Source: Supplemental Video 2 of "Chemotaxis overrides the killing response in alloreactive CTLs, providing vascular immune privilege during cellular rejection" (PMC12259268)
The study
The authors examine how cytotoxic CD8+ T cells interact with blood vessel (endothelial) and tubular epithelial cells of a rejected kidney graft. In the mouse part, C57BL/6 recipients of a kidney from an OVA-transgenic donor receive labelled effector T cells.

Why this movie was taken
It belongs to a set of two-photon intravital recordings (Videos 1-3) of T cells in the living graft. By the colours of the matching figure, yellow cells are OT-I cells, specific for the graft antigen OVA; cyan cells (brightest ones look white) are P14 cells, specific for a viral peptide and used as non-specific controls; both were cotransferred. Red is injected fluorescent dextran marking the vascular compartment. Single panel; a cyan arrowhead marks one cell, apparently a P14 cell. The caption gives only the video number, so the compartment this clip was chosen to show is uncertain. No clock or scale bar is visible in the supplied frames; frame interval not stated.

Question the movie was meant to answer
How does the marked T cell behave over time relative to the dextran-filled vessels, and how does it compare with the other labelled T cells?

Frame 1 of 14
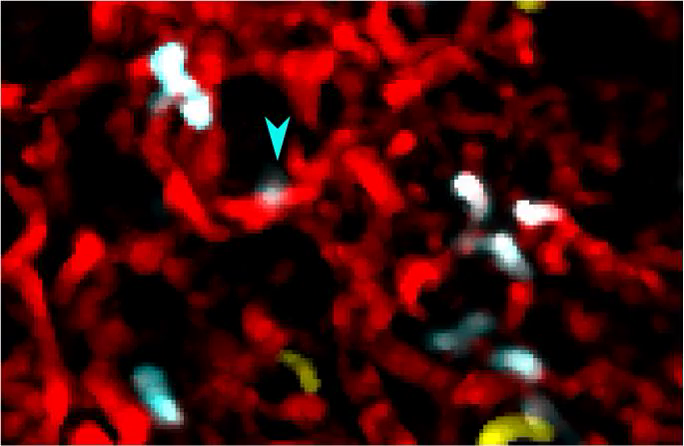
The living graft's cortex is perfused through a mesh of peritubular capillaries, outlined by dextran still held in plasma, which wraps around rounded unlabelled spaces that are probably tubules. Effector CD8+ T cells arrive through these capillaries. Known from other tissues, they are slowed by integrins and chemokines, crawl on the endothelium and may cross into the interstitium, where they can reach tubular epithelium. Crawling and arrest can be driven by inflammation alone, whereas OT-I cells can additionally be stopped by OVA peptide on graft cells. P14 cells lack that signal, so the pair separates antigen-driven behaviour from general inflammatory recruitment.

At the start, the marked P14 cell sits on a capillary running between two tubule-like spaces. Its brighter part overlaps the dextran, while a fainter part reaches toward the neighbouring tubule space. That fits a cell inside the vessel, on its wall, or beginning to exit; overlap in one view cannot decide, since depth is blurred. Several other P14 cells are elongated along vessel paths, as crawling or capillary-squeezed cells would be. The few OT-I cells are curved, perhaps moulded to a vessel or tubule border. Whether any cell is moving or arrested needs the next frames.

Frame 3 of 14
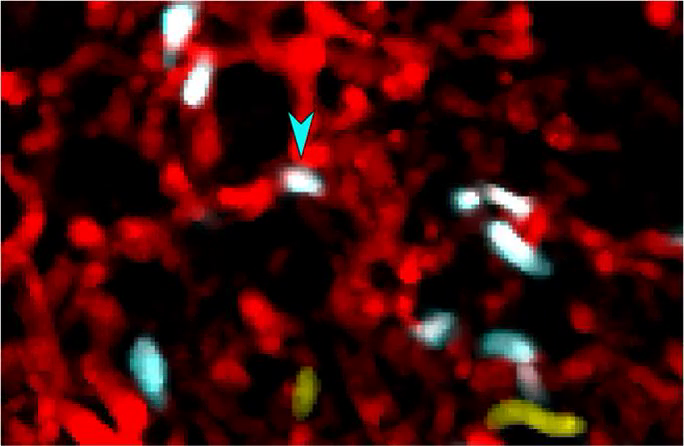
The marked P14 cell is migrating along the capillary wall or lumen rather than holding still. It shifts little at first, then advances about a cell length toward the point where this capillary meets another, and elongates along that path. At the junction the cell occupies a gap in the dextran, as it would if its body displaced plasma from a narrow lumen. A cell just outside the wall could look similar. The earlier hint of exit toward the tubule has weakened: the faint extension is gone, although its brightening suggests that part of this change is depth.

Other P14 cells also move: an upper pair separates, and several to the right shift and change shape. The OT-I cells are not fixed either, with the smaller one moving against the slight tissue drift and the larger one uncurling. Antigen has therefore not visibly frozen them in place, and slow displacement like this suggests crawling, probably integrin-dependent, rather than free flow.

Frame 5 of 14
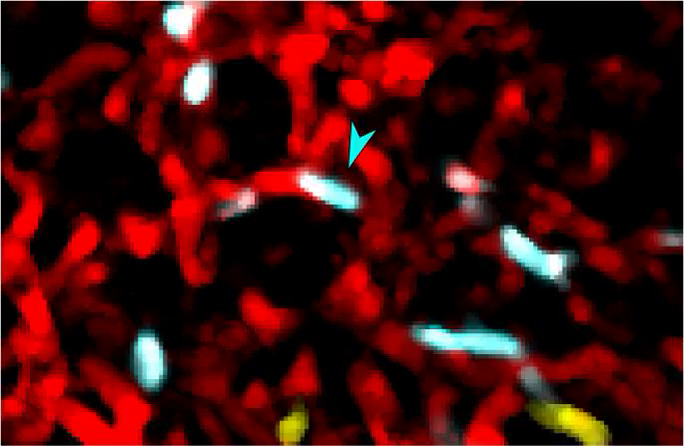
The marked P14 cell keeps crawling around the tubule border, and now it stretches as it goes. Its leading end advances while its trailing end barely moves, as expected when actin-driven protrusion outpaces release of the rear. A narrow lumen could also draw it out. The trailing end still meets the dextran-filled capillary, but the leading part shows little dextran overlap. The cell may be plugging a thin capillary and excluding plasma, or its front may have left the vessel; the curved path favours the first without proving it.

A second, fainter P14 cell advances behind it along the same capillary edge, suggesting a shared route. Motility varies without cognate antigen: P14 cells at the lower left and beside the upper tubule hardly move, while one at the lower right elongates until it abuts its neighbour. Both OT-I cells keep travelling, the smaller with steady displacement, so neither shows antigen-induced arrest yet.

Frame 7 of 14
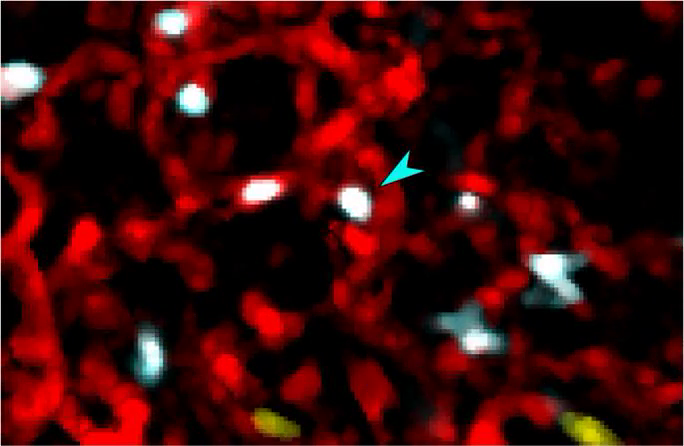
The marked P14 cell pulls in its rear and rounds up: the trailing end moves forward while the front gains little ground, completing the stretch-then-retract cycle of a crawling T cell. Dextran briefly fills the junction its rear has just left, as plasma would on re-entering a narrow lumen the cell had plugged. The cell then nearly pauses at the tubule border, close to a capillary branch. A dextran-filled segment now lies just ahead along that border, so staying within a narrow capillary remains plausible. However, the neighbouring vessels change appearance, probably through a focus shift, so exit is not excluded.

The follower P14 cell keeps advancing and is now flanked by dextran, stronger evidence for an intravascular position. On the right, one elongated P14 cell and the end-to-end pair below it become compact with fainter side arms, perhaps probing capillary branches, although in the pair overlapping cells could look alike. The lower-left P14 cell stays put, while another enters at the left edge. Both OT-I cells still travel, in opposite directions, so pausing here is not restricted to antigen-specific cells.

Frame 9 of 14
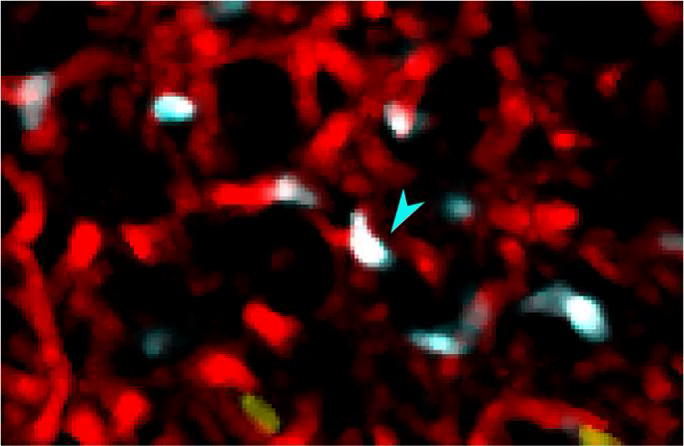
The marked P14 cell resumes crawling after its brief pause, stretching along the tubule border and then turning. It first occupies the position of the dextran-filled segment that lay ahead, as a cell displacing plasma from a narrow capillary would. Its broad front then swings toward the adjoining tubule-like space, trailing a tapered rear. Dextran touches its flank but not its front, so it may be taking an unfilled branch or beginning to exit.

The follower P14 cell now gives clearer evidence of being intravascular: dextran fills the lumen behind it, and its fainter front bends along the path the marked cell took. Of the two P14 cells on the right, one drapes around a tubule border and the other advances with a trailing arm, so the earlier side arms need not have been branch probing. The lower-left cell fades almost in place, probably leaving the focal plane. The smaller OT-I cell keeps creeping and the larger nears the field's edge; neither visibly arrests.

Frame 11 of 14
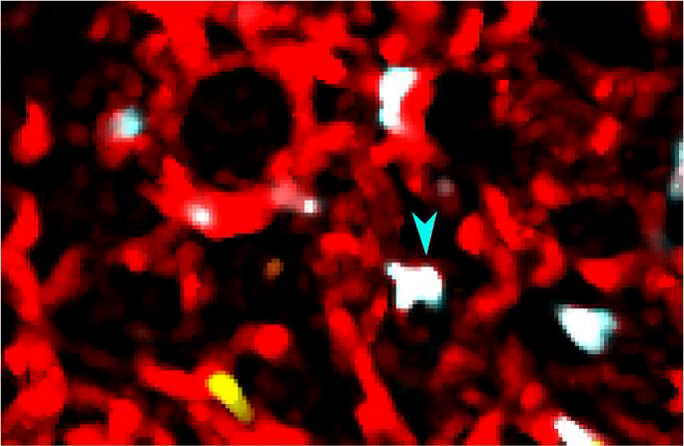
The marked P14 cell now looks more like a cell leaving its capillary than one following a lumen. It first stretches, its thin rear still touching dextran while a broad front pushes beside the tubule-like space. The rear then pulls in, and the whole body lies in a dextran-poor area with several blunt protrusions. Such a tethered-rear, bulky-front shape would suit transendothelial migration followed by probing of interstitium. Surrounding vessels brighten overall yet none encloses the cell, although an unperfused capillary or a focus shift could still explain this.

The follower P14 cell barely advances and stays at the dextran-filled lumen's end, where a further P14 signal now appears upstream, probably inside the vessel. An upper P14 cell lengthens and moves along a dextran-lined path, while the right-hand one retracts its trailing arm with little net movement and the draped one fades from view. The smaller OT-I cell crawls on, if anything faster than before; the larger is almost out of the field, a P14 cell just behind it along one vessel. If the marked cell has exited, cognate OVA recognition was probably not required.

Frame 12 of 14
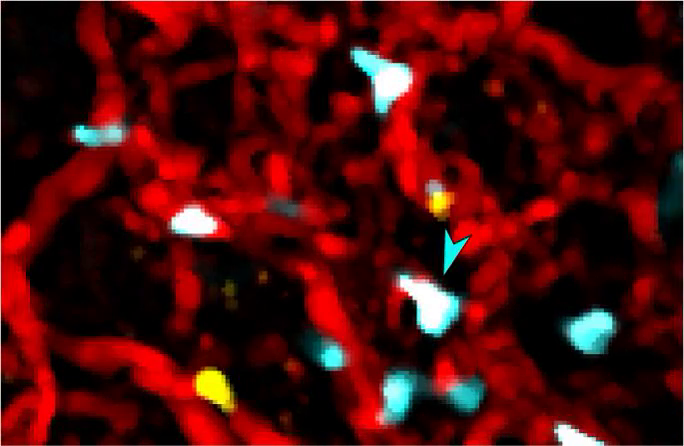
The marked P14 cell is polarised again and keeps crawling. The blunt protrusions seen before are replaced by one broad front, which moves into the dextran-poor area while a tapered rear lags, still touching a thin strand of dextran. This suggests actin-driven extension with a rear that is adhered or held in a tight gap, possibly the endothelial wall. The imaged depth has clearly changed, since round tubule outlines give way to long capillaries. Even so, no dextran encloses the front, which modestly supports exit; an unperfused capillary remains possible.

The same depth change probably explains the P14 cells now visible below the marked cell and the small OT-I signal touching a P14 signal above it, so these need not be arrivals. It may also explain why the follower dims and the cell upstream brightens. The upper P14 cell puts out arms at a capillary's end, while the right-hand one rounds up almost in place. The smaller OT-I cell shifts only slightly beside its vessel, too briefly to call arrest.

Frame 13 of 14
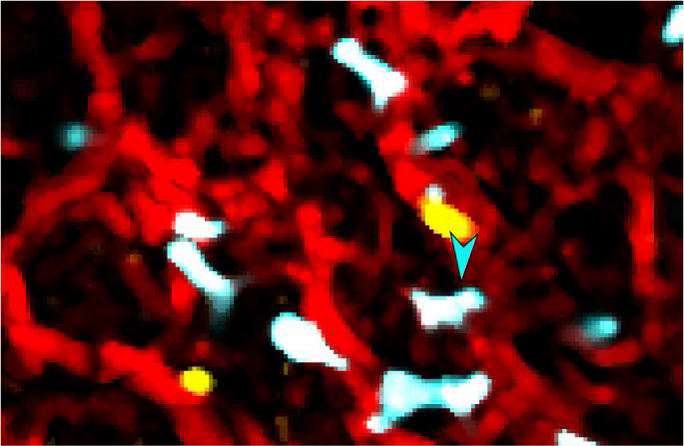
The marked P14 cell changes heading without stopping, as a crawling T cell does when one protrusion loses out and another takes over. A blunt arm pushes out on the side away from the old rear, the tapered rear shortens and follows, and the body goes on advancing relative to the tissue, somewhat more slowly than in the step before. Dextran persists only faintly by the old rear, and none encloses the cell. Lobes spreading to opposite sides suit interstitial probing better than confinement in a narrow tube, though a capillary branch could also give this shape.

A P14 cell beside the long capillary now shows a broad body and a thin tail along an uninterrupted dextran column, probably perivascular. Its brightening, like the newly visible P14 cells, the joined lower pair and the fuller upper OT-I cell, probably reflects depth as vessels change again. That OT-I cell still touches a small P14 signal, possibly by overlap. The lower-left OT-I cell rounds up but still shifts about half a cell length along its capillary, so rounding here does not mark an antigen-driven stop.

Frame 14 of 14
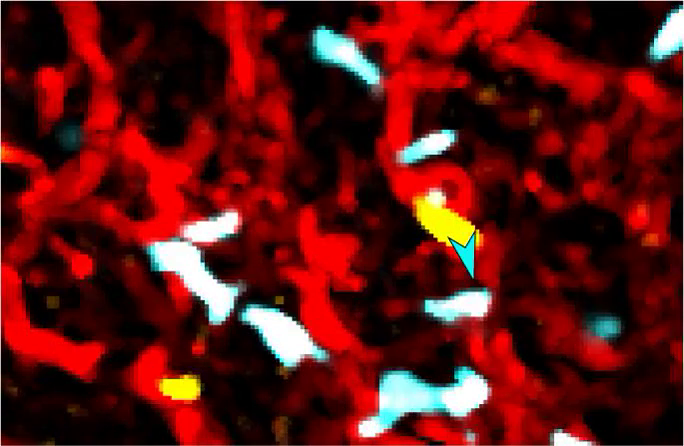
The marked P14 cell continues along the heading it has just taken. Its trailing side follows as a thin rear, the competing lobes disappear, and its brighter body gathers into the newer arm, which now lies against a dextran-filled capillary on the far side of the dextran-poor area. A short move between vessels like this suits a probably interstitial cell touching a capillary from outside, though an unperfused connecting branch is still possible.

The P14 cell beside the long capillary shifts its body away from the uninterrupted dextran column while its tail stays close, strengthening a perivascular reading. The upper P14 cell withdraws its arms and moves off. The lower-left OT-I cell flattens and keeps creeping along its capillary. The upper OT-I cell barely shifts, still touching the small P14 signal, but this is too short to establish antigen-driven arrest. Overall, P14 cells crawl, pause and probably exit without cognate antigen; the clip shows no clear OT-I difference.

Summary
Effector CD8+ T cells survey the perfused graft by crawling through and around capillaries, probably using integrin adhesion and actin-driven protrusion. No interval is given, so times are frame numbers. The marked P14 cell begins on a dextran-filled capillary (frame 1), then follows it around a tubule border, stretching by frame 5. It pulls in its rear and nearly pauses by frame 7, then resumes and turns by frame 9. In frames 10-12 it pushes a broad front into a dextran-poor area, its tapered rear touching dextran in frames 10 and 12, as a cell leaving a capillary might. In frame 13 it changes heading without stopping, and by frame 14 it reaches another capillary. Other P14 cells variously crawl, hold position or change shape. The smaller OT-I cell seen from the start creeps throughout; the larger leaves the field, and a third, seen only late, barely shifts. None shows demonstrated arrest. Imaged depth shifts late, most strongly between frames 11 and 12, so cells newly visible then need not be arrivals.

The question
The movie answers this partly. Frames 1-9 show clearly that the marked P14 cell migrates along the vessel network, alternating stretching, retraction and one near-pause; whether it is inside the lumen or on the wall is less certain. Frames 11-14 favour exit into interstitium, because dextran never encloses the cell and it spreads lobes, but the depth shift and a possible unperfused capillary prevent proof. Its behaviour falls within the range of the other P14 cells. The smaller OT-I cell covers somewhat less ground per frame, but one cell cannot establish a specificity difference. Arrest can be recognised in such recordings: in a companion clip (Supplemental Video 3, same colours assumed) two OT-I cells keep their spacing in a dextran-free space for at least 16 frames while a P14 cell moves past. The OT-I cells here lie mostly along vessels, and a commentary on the study reports that CD8+ T cells move faster inside graft vessels and arrest more outside them (PMC12259266), so continued crawling here need not mean antigen is ignored. Cognate OVA recognition is evidently not needed for crawling, and probably not for exit; earlier work described there found bystander exit, unlike that of graft-specific cells, sensitive to blocking chemokine signalling.

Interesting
First, a follower P14 cell takes the marked cell's capillary route (frames 5-9), then stalls at the end of the dextran-filled lumen (frames 9-11). This could reflect shared vessel geometry, local endothelial chemokine or adhesion molecules, or a leader effect. The shared path is fairly certain, its cause is not; many tracks with integrin or chemokine-receptor blockade would test it.

Second, dextran gives way where the marked cell crawls and returns behind it: the junction is filled in frame 1, occupied by the cell in frames 3-4 and filled again in frame 6. T cells may therefore plug narrow capillaries and reduce local perfusion even without cognate antigen. Confidence is moderate at best, since a cell outside the wall or a depth change could look similar. Fast line scans of red-cell flow with labelled endothelium would test it.

Third, an OT-I cell stays beside a small P14 signal near a vessel (frames 12-14). An antigen-engaged OT-I cell might hold bystanders through local cytokines or adhesion, but chance overlap is likely and confidence is low. Longer volumetric imaging, comparing contact durations in OVA-positive and OVA-negative grafts, would test it.

